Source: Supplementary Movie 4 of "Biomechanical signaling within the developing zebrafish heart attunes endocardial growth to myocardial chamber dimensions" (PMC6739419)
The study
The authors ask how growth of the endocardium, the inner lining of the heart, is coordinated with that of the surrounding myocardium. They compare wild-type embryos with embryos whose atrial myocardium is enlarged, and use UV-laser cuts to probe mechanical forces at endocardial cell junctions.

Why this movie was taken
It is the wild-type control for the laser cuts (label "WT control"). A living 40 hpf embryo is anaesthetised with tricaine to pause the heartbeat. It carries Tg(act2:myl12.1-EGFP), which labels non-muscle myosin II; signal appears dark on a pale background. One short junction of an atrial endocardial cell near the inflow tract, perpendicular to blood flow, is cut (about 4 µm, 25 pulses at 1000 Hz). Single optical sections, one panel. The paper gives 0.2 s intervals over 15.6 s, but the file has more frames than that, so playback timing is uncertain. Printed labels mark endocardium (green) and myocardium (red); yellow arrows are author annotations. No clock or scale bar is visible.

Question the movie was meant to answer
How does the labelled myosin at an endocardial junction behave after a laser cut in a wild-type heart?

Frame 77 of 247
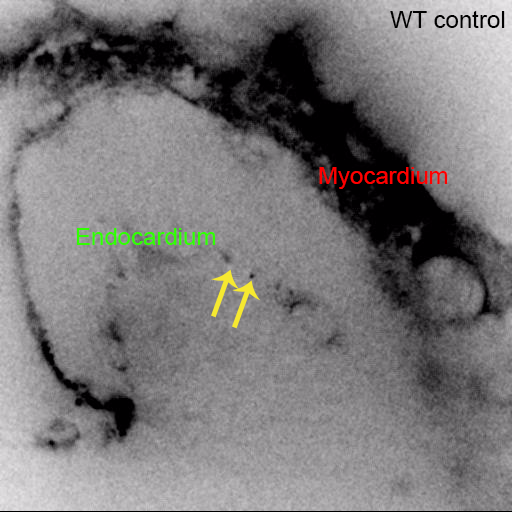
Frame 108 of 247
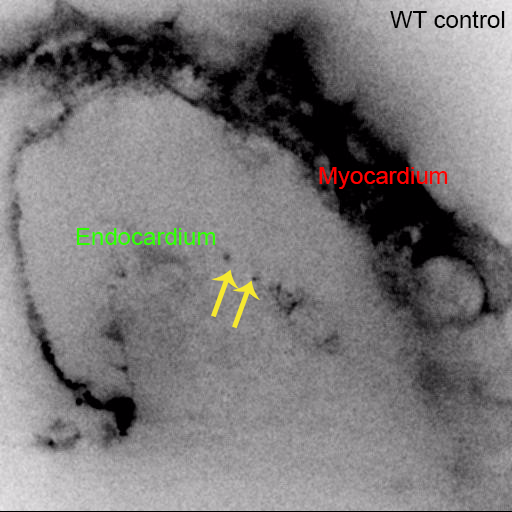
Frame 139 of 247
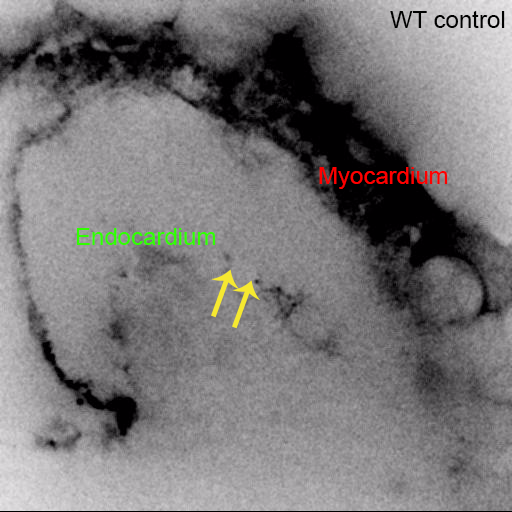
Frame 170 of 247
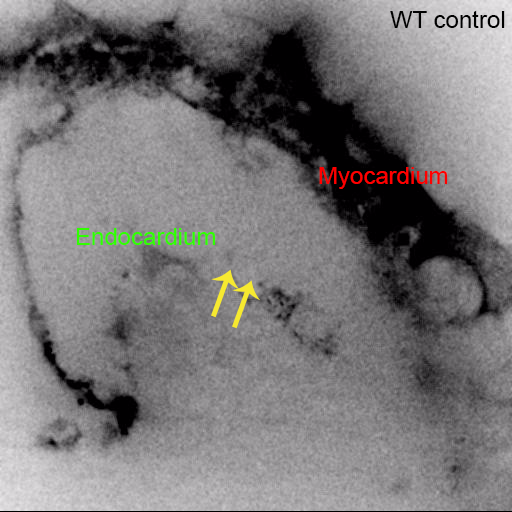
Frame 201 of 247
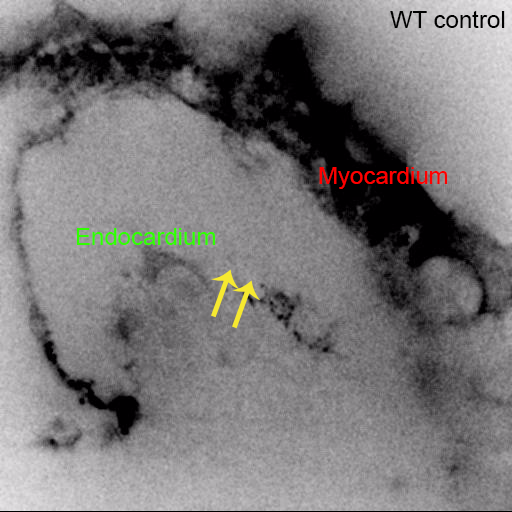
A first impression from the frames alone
Granular myosin signal appears first on the wound-facing edge of the cluster, then farther from the cut. Seen: at frame 57 the cluster is one compact patch. By about frames 64-78 small puncta appear on its wound-facing side, by 92-113 the cluster is a branched granular net, around 134-155 a thin strand links it to the outer patch, and by 183-247 that strand is strongly beaded. The cluster looked stable in frames 1-43. Inference: this order could be a spreading contractile response in intact cells, triggered by a signal from the wound such as calcium or released cell contents, rather than recruitment to the cut ends. The streak beside the near arrow appears late (about 183) although it is close to the cut, which breaks a simple distance-ordered wave. A tilted sheet sweeping through one optical section could give a similar sequence.

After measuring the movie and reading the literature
Delayed myosin change beside a heart-lining cut
In one wild-type zebrafish heart, 5 to 27 seconds after a laser cut in its inner lining, the myosin-rich patch on one side of the cut turned grainy from the near edge outward; this may be a delayed contraction mixed with tissue moving into the imaged plane, and a travelling signal was not shown.

Tests that could decide the cause are missing: there is no z-stack over time, membrane colour, calcium reporter, inhibitor or second wild-type cut. Tests that could be run went against a travelling signal.

The sequence itself is real on one side of one wild-type cut. The cluster is steady beforehand. Then the wound-facing edge becomes granular at frame 72, the core at 82, the strand at 160 and the outer patch at 181. Published Fig. 4c panels match this file at 0.2 s per frame, giving roughly 5 to 27 s after the cut. A streak near the cut rises late, while a left blob and a top patch do not fit the order; the whole-field correlation with distance is 0.15.

Tissue also moves. The near cut end doubles its speed toward the cluster while graininess develops, and heart walls later approach each other by 2-4 px. Delayed local contraction explains this best. But the late speed-up is clear in only 1 of 6 tracked cut ends: the other wild-type end slows, the hs:wnt8a end behaves as simple recoil, the cdh5 ends show no comparable change, and the nkx2.5/nkx2.7 end is ambiguous because its heart wall moves. A contraction model explains 29% of the displacement variance here and at most 15% elsewhere.

Focus is the serious rival. Uncut endocardium viewed face-on is naturally a granular myosin net. In the cut heart the far end fades as other structures come into view. Signal amount is ambiguous: region means barely rise or fall, whereas the brightest broad signal 40-80 px away rises from 13 to 34. A contracting tilted sheet would both condense and enter the plane.

Of three other cut hearts, hs:wnt8a shows a clear delayed accumulation, cdh5 does not, and nkx2.5/nkx2.7 is uncertain. None repeats the near-to-far order.

The paper analyses initial recoil and excluded cuts with an immediate wound response. Its figure crop and 15.6 s limit omit most of this event. The image of Supplementary Fig. 7 could not be displayed; its legend describes recoil only.

The nearest paper opened shows intact frog epithelium contracting 10-20 s after cell lysate is applied. What is left as new is a possible endocardial instance with a wound-facing start, in one heart. Seen: granulation order, movement, accumulation. Untested: myosin recruitment, contraction by particular cells, and any trigger.

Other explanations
1. Tilted lining moving through one optical section (about 35% as the main cause). For: uncut WT lining seen face-on already shows a granular net (1 of 1 stack); the far cut end fades ~60 to ~9 while left arch, top patch and a ring-shaped cell appear or sharpen; region means change little. Against: in-plane convergence with block correlations 0.93-0.97 at the left wall, mostly steady sharpness of static structures, late speed-up of the near end. Something must still move the sheet, so this overlaps with contraction.
2. Travelling signal giving distance-ordered onset (about 10%, within the contractile reading). For: order of 4 regions on one side. Against: streak, left blob, top patch; rho 0.15; 0 of 3 other movies.
3. Passive recoil or pressure loss (about 8%). For: far end and the hs:wnt8a end simply decelerate. Against: near end speeds up late.
4. Myocardial movement despite tricaine (about 7%). For: inward myocardial motion 2-4 px; also moves in hs:wnt8a and nkx hearts. Against: granulation starts at frames 72-82, when wall motion is at most ~0.3 px.
5. Bleaching, rescaling, compression: rejected; mean brightness and the main lumen control are flat.

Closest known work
Nearest opened: PMC12516192 (passages). Wounding, lysate or ATP makes intact Xenopus embryonic epithelium contract 10-20 s after lysate, for 30-90 s, myosin-dependent. Same: contraction of uninjured neighbours on this timescale. Different: frog ectoderm, tested signal and inhibitors. What is left as new: a possible instance in zebrafish endocardium, with granular myosin appearing first on the wound-facing edge, in one heart.
PMC6893293 (passages): UV calcium uncaging in single fly epithelial cells gives contraction within a minute with medial myosin build-up. Same: delayed myosin build-up with contraction. Different: no wound; confined to the target cell.
PMC12848307 (passages): laser cuts of zebrafish endothelial actin bundles, recoil over 10 s. Same: cut zebrafish endothelium. Different: no delayed contraction in passages read.
PMC3629559 (abstract opening only): laser wound calcium flash spreading cell rows in fly epidermis; myosin not mentioned in the part read.
PMC13738708 (abstract opening only): single-cell laser injury, endothelial calcium wave ~197 µm; myosin not mentioned in the part read.
From memory only, not found: a 2013 fly notum study of actomyosin waves after wounding.

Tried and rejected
Splices or repeats: none beyond frame 1=2 and the flash. Rigid drift: regions move in different directions. Field-wide wave: weak, rho 0.15; the map is contaminated by moving wall edges and threshold effects, so weak evidence either way; the other movies gave 0.37, 0.21 and 0.36 on the same contaminated measure and I do not count these as waves. Backward tracing of puncta: several traces jumped between puncta and are not used; only the near cut end and one Movie 5 punctum are. Late speed-up as a general feature: rejected, clear in 1 of 6 cut ends. Ring measures within 40 px jump right after the cut in all movies partly because the added arrows change. Speeds in µm: not given; the figure's 20 µm bar implies a ~15 µm gap for a stated 4 µm cut.

